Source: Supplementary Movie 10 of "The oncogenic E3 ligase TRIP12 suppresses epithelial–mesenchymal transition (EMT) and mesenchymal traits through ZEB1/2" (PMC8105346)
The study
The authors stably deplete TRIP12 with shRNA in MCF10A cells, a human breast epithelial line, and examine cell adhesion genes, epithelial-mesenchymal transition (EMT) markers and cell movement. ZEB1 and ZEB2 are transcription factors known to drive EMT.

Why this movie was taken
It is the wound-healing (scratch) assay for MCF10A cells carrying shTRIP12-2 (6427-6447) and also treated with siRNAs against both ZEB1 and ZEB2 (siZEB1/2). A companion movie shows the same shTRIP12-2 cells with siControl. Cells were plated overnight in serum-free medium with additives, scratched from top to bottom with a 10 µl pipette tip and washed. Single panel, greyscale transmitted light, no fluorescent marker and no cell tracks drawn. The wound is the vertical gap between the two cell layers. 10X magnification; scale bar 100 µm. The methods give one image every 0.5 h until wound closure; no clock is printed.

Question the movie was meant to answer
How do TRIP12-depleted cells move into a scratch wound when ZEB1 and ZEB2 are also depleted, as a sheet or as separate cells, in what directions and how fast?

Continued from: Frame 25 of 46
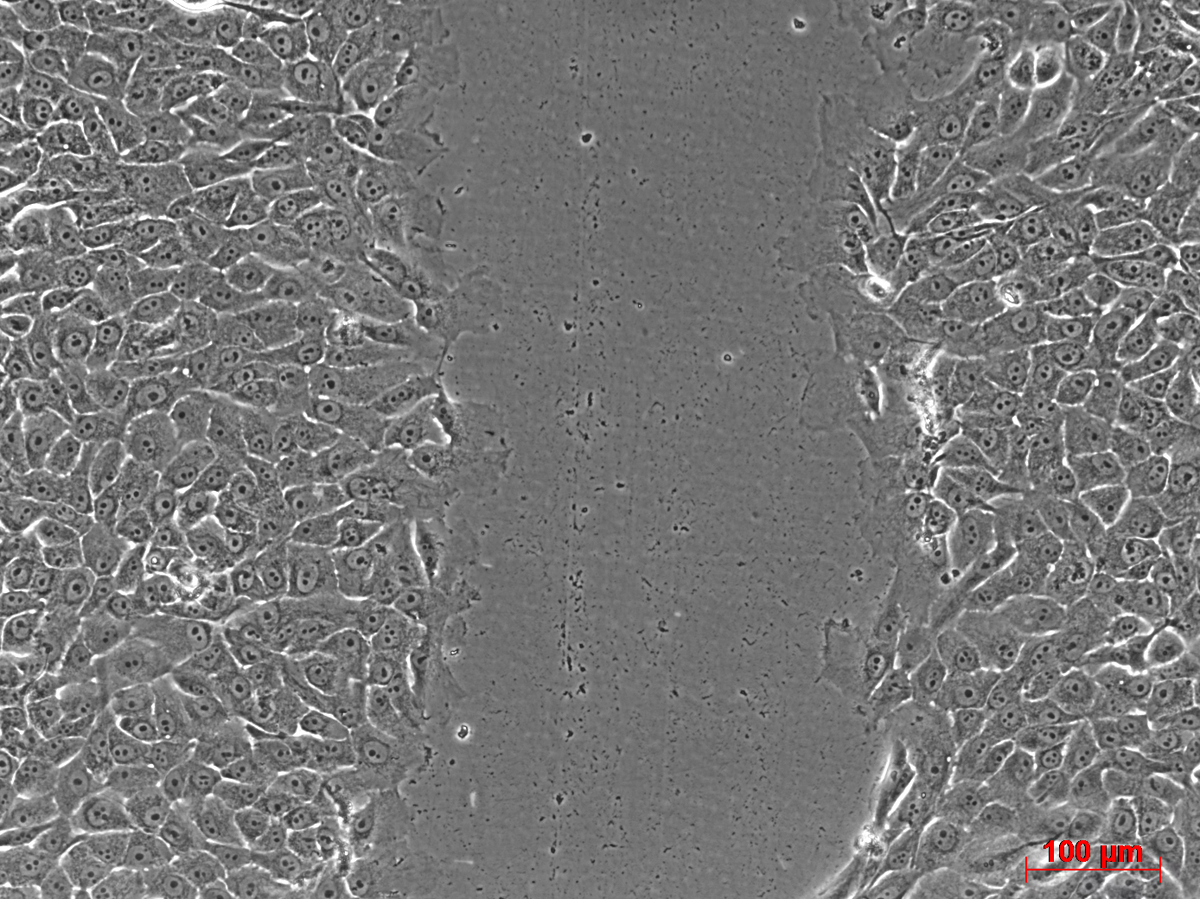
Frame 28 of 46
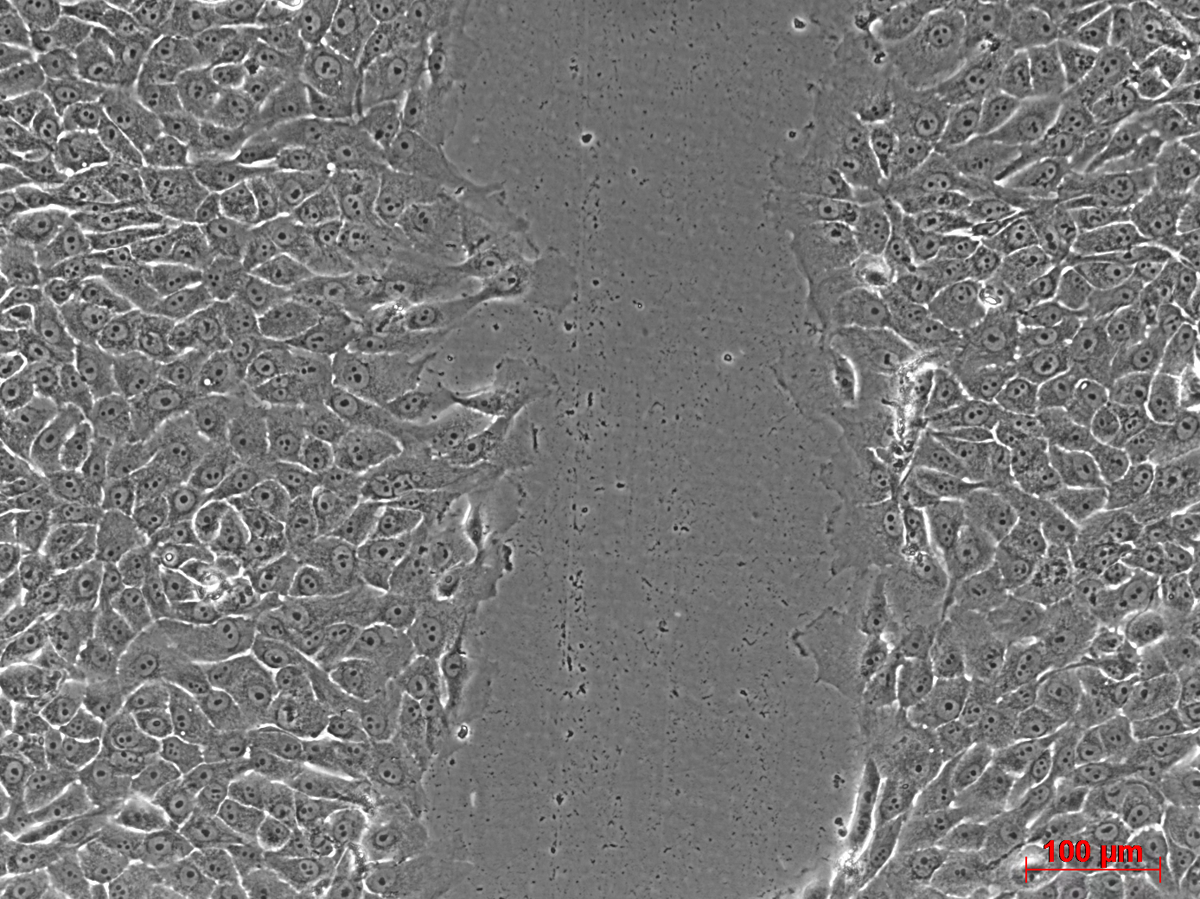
One front has changed from sharing its advance to being pulled into two fingers, but the leaders still have followers. One leader's nucleus moved about 75 µm in 1.5 h (roughly 50 µm/h), keeping pace with its lamella, which now leaves a gap of about 170 µm. Behind it, cells are elongated along its path; a bright body a few rows back moved about 40 µm, but one deeper in the sheet only about 15 µm. That gradient means tissue stretch, consistent with junctions passing the leader's traction backward and losing some of it on the way.

Between the fingers, a thin cell strand lengthened, then disappeared, probably by detaching and retracting, while the concavity barely advanced. Local cohesion thus gave way sideways, without releasing single cells.

Opposite, progress is slower and some lamellae drew back. The oblique group's leader has reversed its earlier pattern: its lamella extended about 20 µm while its nucleus stayed put, suggesting alternating protrusion and translocation. Elsewhere the gap remains up to about 320 µm.

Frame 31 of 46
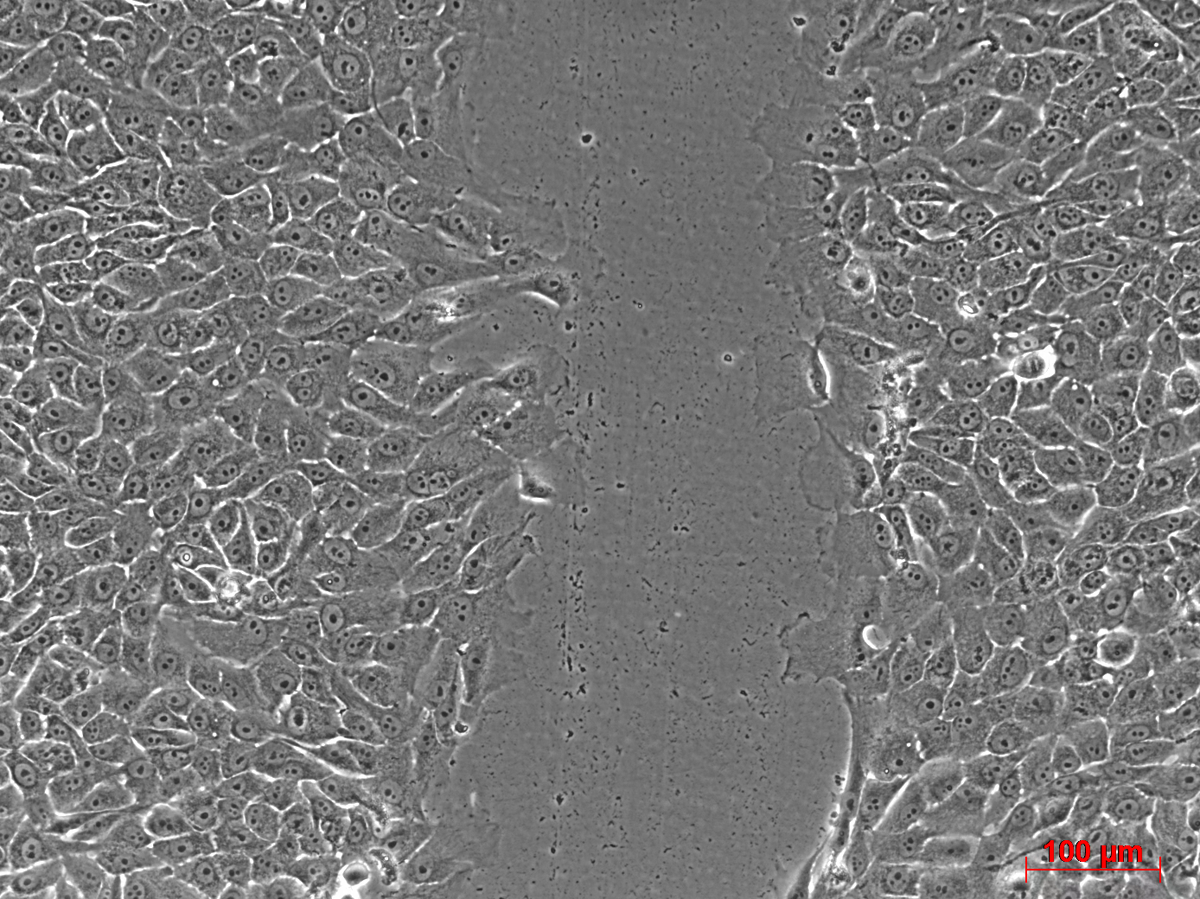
The followers are now catching up with the first leader because the leader has slowed, so the sheet is relieving some of the stretch that made its finger. The leader dropped to about 20 µm/h, moving roughly 30 µm in 1.5 h, while the bright body a few rows back kept its earlier pace and moved about 40 µm. One deeper in the sheet moved only about 13 µm, no faster than before, so the movement has not yet spread visibly further back. The concavity between the fingers still barely advances. A border cell beyond the second finger travelled about 50 µm obliquely toward its tip and has bare space behind it, but appears joined to its neighbour, so it has not escaped.

Opposite, lamellae and rows behind generally gained 10-30 µm. The oblique group's leader gained little, and a small rounded gap or vacuole appeared behind it. Beside it, a border cell stretched along a smooth arc, so edge tension has probably returned. Further back, a cell rounded up and shows a mitotic chromosome plate. The gap is now about 125-300 µm.

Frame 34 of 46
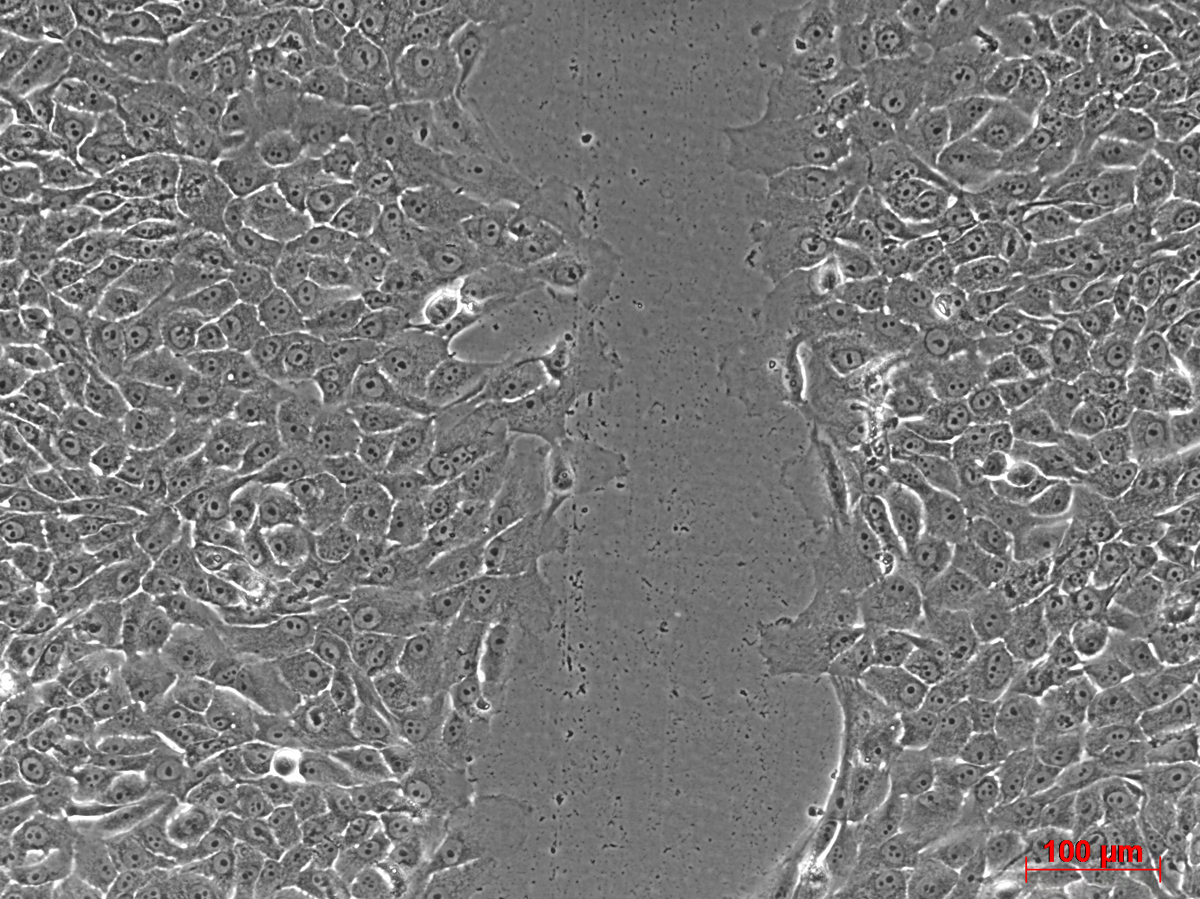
The two fingers have joined at their tips, so this sheet is now closing round its own lagging concavity, leaving an island of bare substrate roughly 90 µm long. The first leader moved only about 15 µm in 1.5 h, whereas a border cell of the second finger gained about 30 µm and spread broad lamellae. The border cell beyond now protrudes directly into the wound but remains tethered to neighbours at both ends.

Opposite, a lamella reached a stationary particle, which then moved about 35 µm toward the sheet in 1 h, against the lamella's advance. At about 0.6 µm/min, this fits adhesion-coupled retrograde actin flow. The damaged stretch advanced about 13-20 µm. The oblique group's leader extended a similar distance and the gap behind it closed, while the smooth arc persists.

The cell with the chromosome plate and a neighbour both divided without leaving the layer. The wound is now about 75-270 µm wide.

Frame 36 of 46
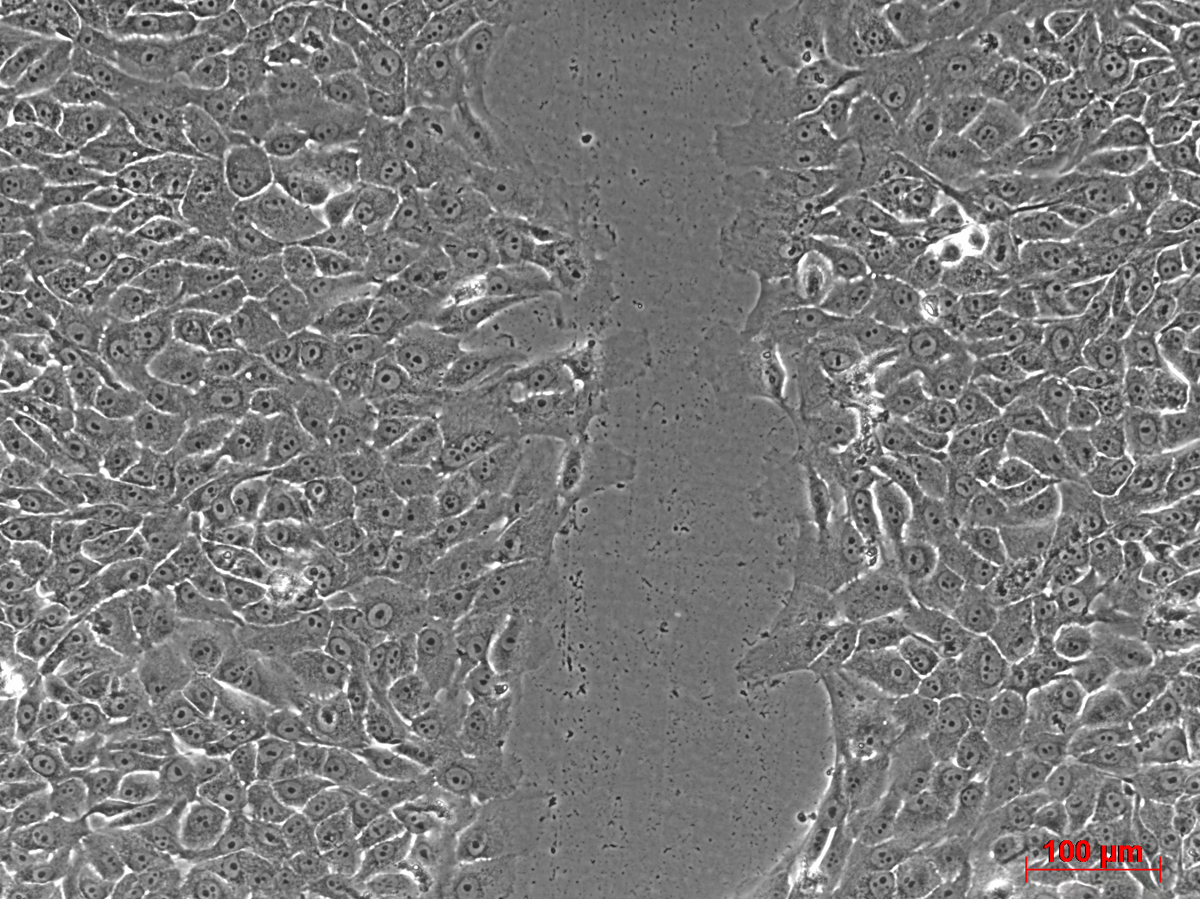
The sheets keep closing as joined fronts, but the most active part of the advance has shifted again. The first leader barely moved in 1 h, while a narrow border cell at the second finger's tip carried its nucleus about 20 µm behind a spreading lamella. Opposite, the cell ahead of the damaged stretch moved about 15 µm and nearby lamellae gained up to 20 µm, leaving a gap of roughly 55-240 µm. The oblique leader's lamella extended about 18 µm and tapered. The smooth arc beside it advanced only about 10 µm, consistent with persistent edge tension.

The substrate island is hardly smaller: both its ends moved forward by about 10 µm, so it is being carried along more than filled. The bridge sealing it is now faint, so the earlier closure is uncertain.

A dividing pair has flattened back into its sheet and a new bright pair, probably daughters, has appeared. No cell has escaped.

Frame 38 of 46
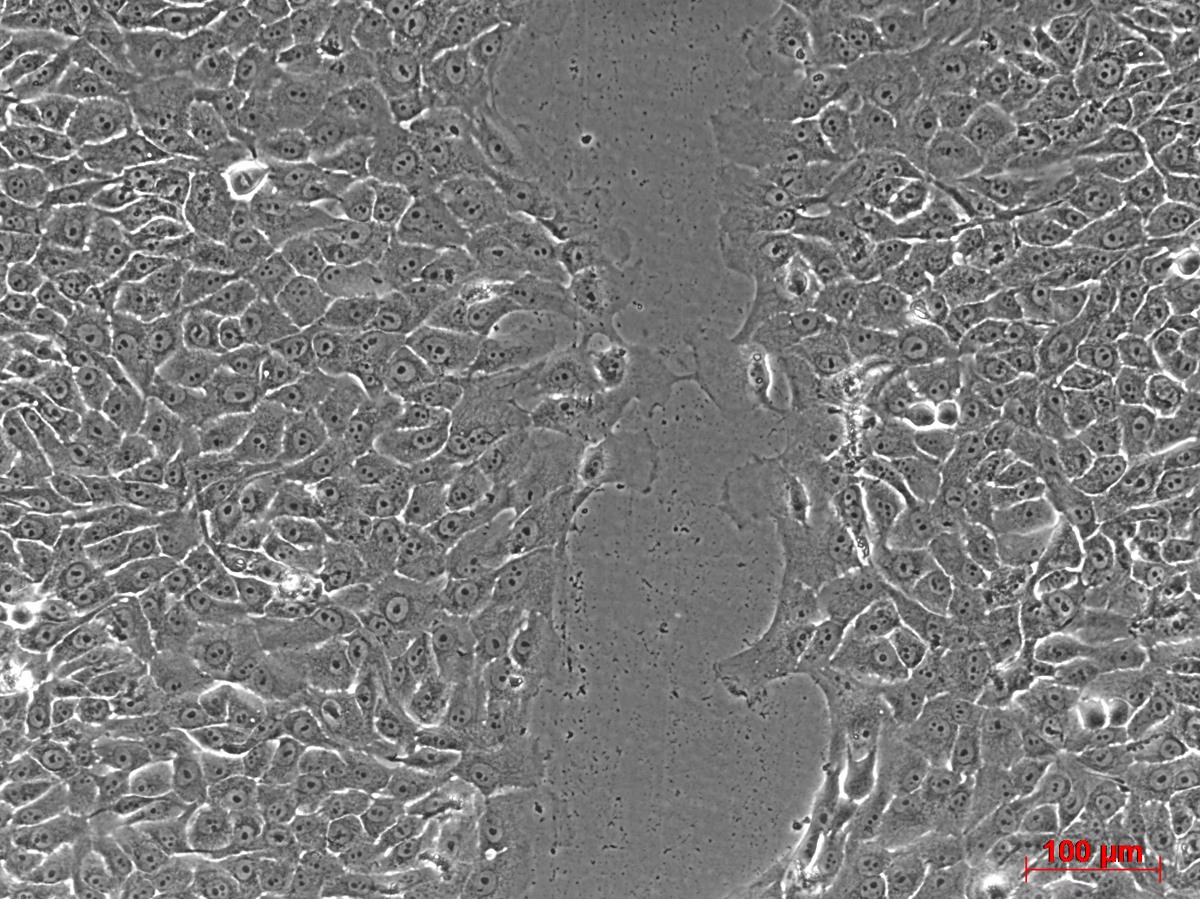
The two sheets have just touched, so the wound is starting to change from free advance to joining. In the last half hour, lamellae from the second finger and from the cell ahead of the damaged stretch have met as ruffled, apparently overlapping edges. In other epithelia, mature contacts stop protruding (PMC7140442), but adherens junctions can also supply the WAVE-Arp2/3 machinery that drives lamellipodia (PMC8265563); it is too soon to know whether this contact will hold or which will follow.

Beside this bridge, the tethered border cell carried its nucleus about 17 µm in 1 h, and an opposite lamella spread nearly 30 µm. The trapped substrate island has shortened to about 60 µm as cells move in at its sealed end, supporting the earlier closure after all. Beside the smooth arc the margin barely moved, leaving over 200 µm open.

Two cells well behind the front rounded up and split across the margin. A third, along the arc, rounded then became narrow and tapered, so its division is uncertain. No cell has escaped.

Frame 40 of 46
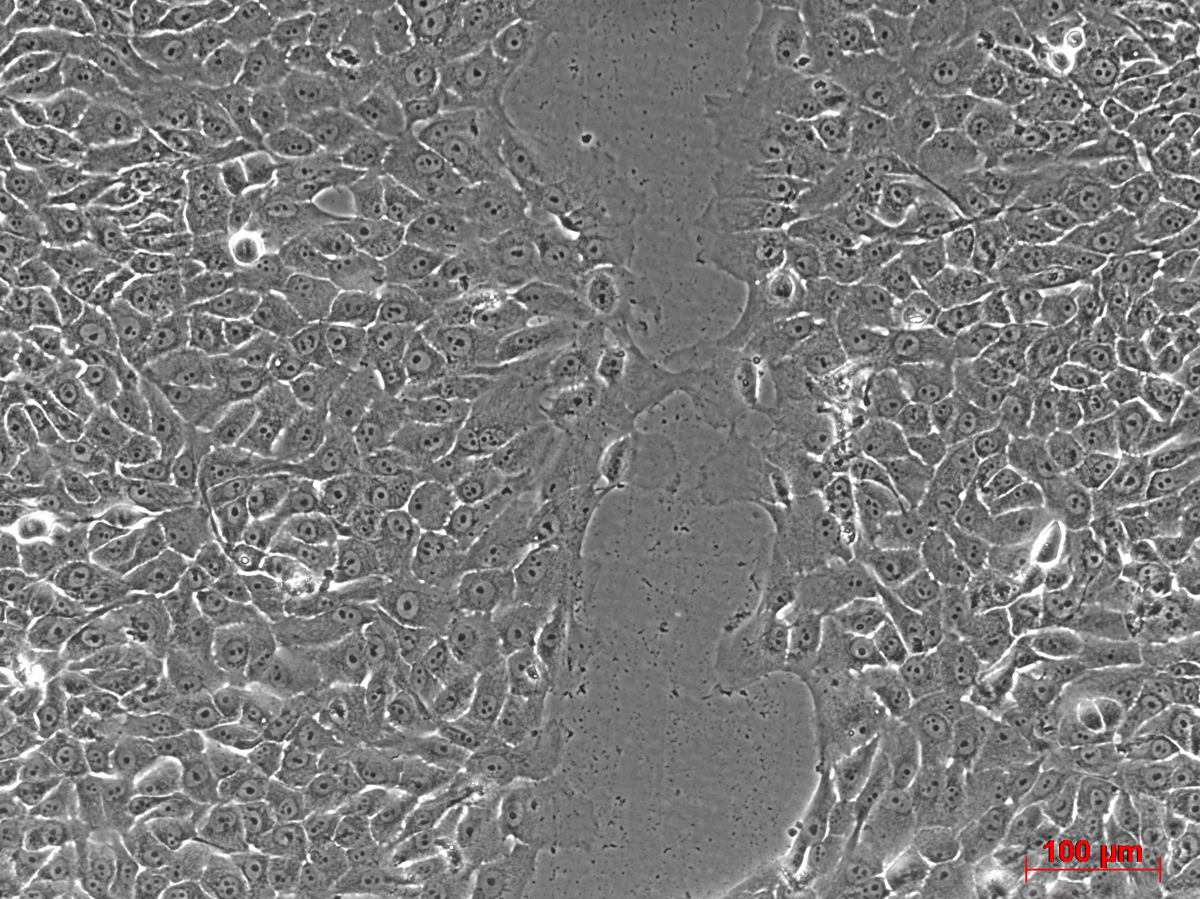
The sheets are passing from first touch to stable attachment. The earlier contact has become a continuous cell bridge with smooth, concave sides, so it has held for at least an hour and is probably under tension; junctions and actin cannot be seen directly. Leading-cell nuclei beside it have almost stopped, whereas the neighbouring tethered border cell carried its nucleus about 16 µm and its opposite counterpart about 13 µm. This is consistent with contact inhibition of forward protrusion, though lack of space would also stop them. Their lamellae now appear to have met in a second contact, probably enclosing a small bare patch between the bridges.

The older trapped island has narrowed to little more than a slit. Away from the bridges, the smooth arc advanced only about 10 µm, and up to 190 µm remains open.

Within the layer, one rounded cell split and its daughters are respreading. Another rounded abruptly, then became narrow and bright; division, detachment or damage all remain possible. No cell has escaped into the gap.

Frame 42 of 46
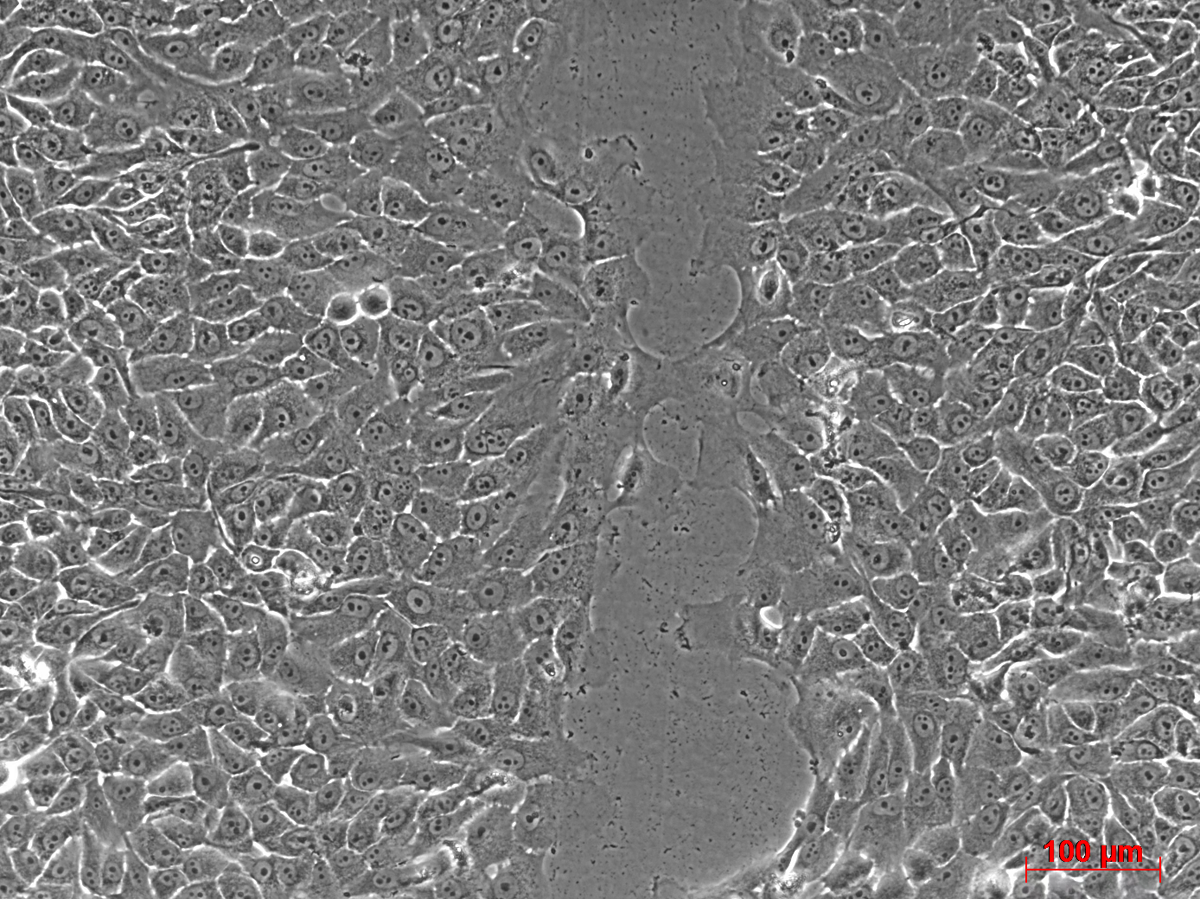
The first bridge is becoming tissue rather than overlapping lamellae: one leading cell has carried its nucleus about 20 µm into it, becoming broader and less compressed, while its opposite counterpart moved only about 7 µm. Contact therefore did not stop forward movement on both sides, so contact inhibition is at most partial here. The second bridge has also held, sealing off a smooth-rimmed bare patch roughly 40-50 µm across, and nuclei on both sides of it still advance about 12-16 µm.

The oblique leader is now the most active edge, extending about 25 µm and carrying its nucleus about 16 µm. The arc gained about 13 µm, leaving up to roughly 170 µm open. Beyond the first bridge, lamellae have nearly closed off another pocket.

In the layer, a rounded cell split and its daughters respread, while a flat neighbour rounded and divided across the margin within 1 h. The narrow bright cell seems to have flattened back, arguing against detachment. No cell has escaped.

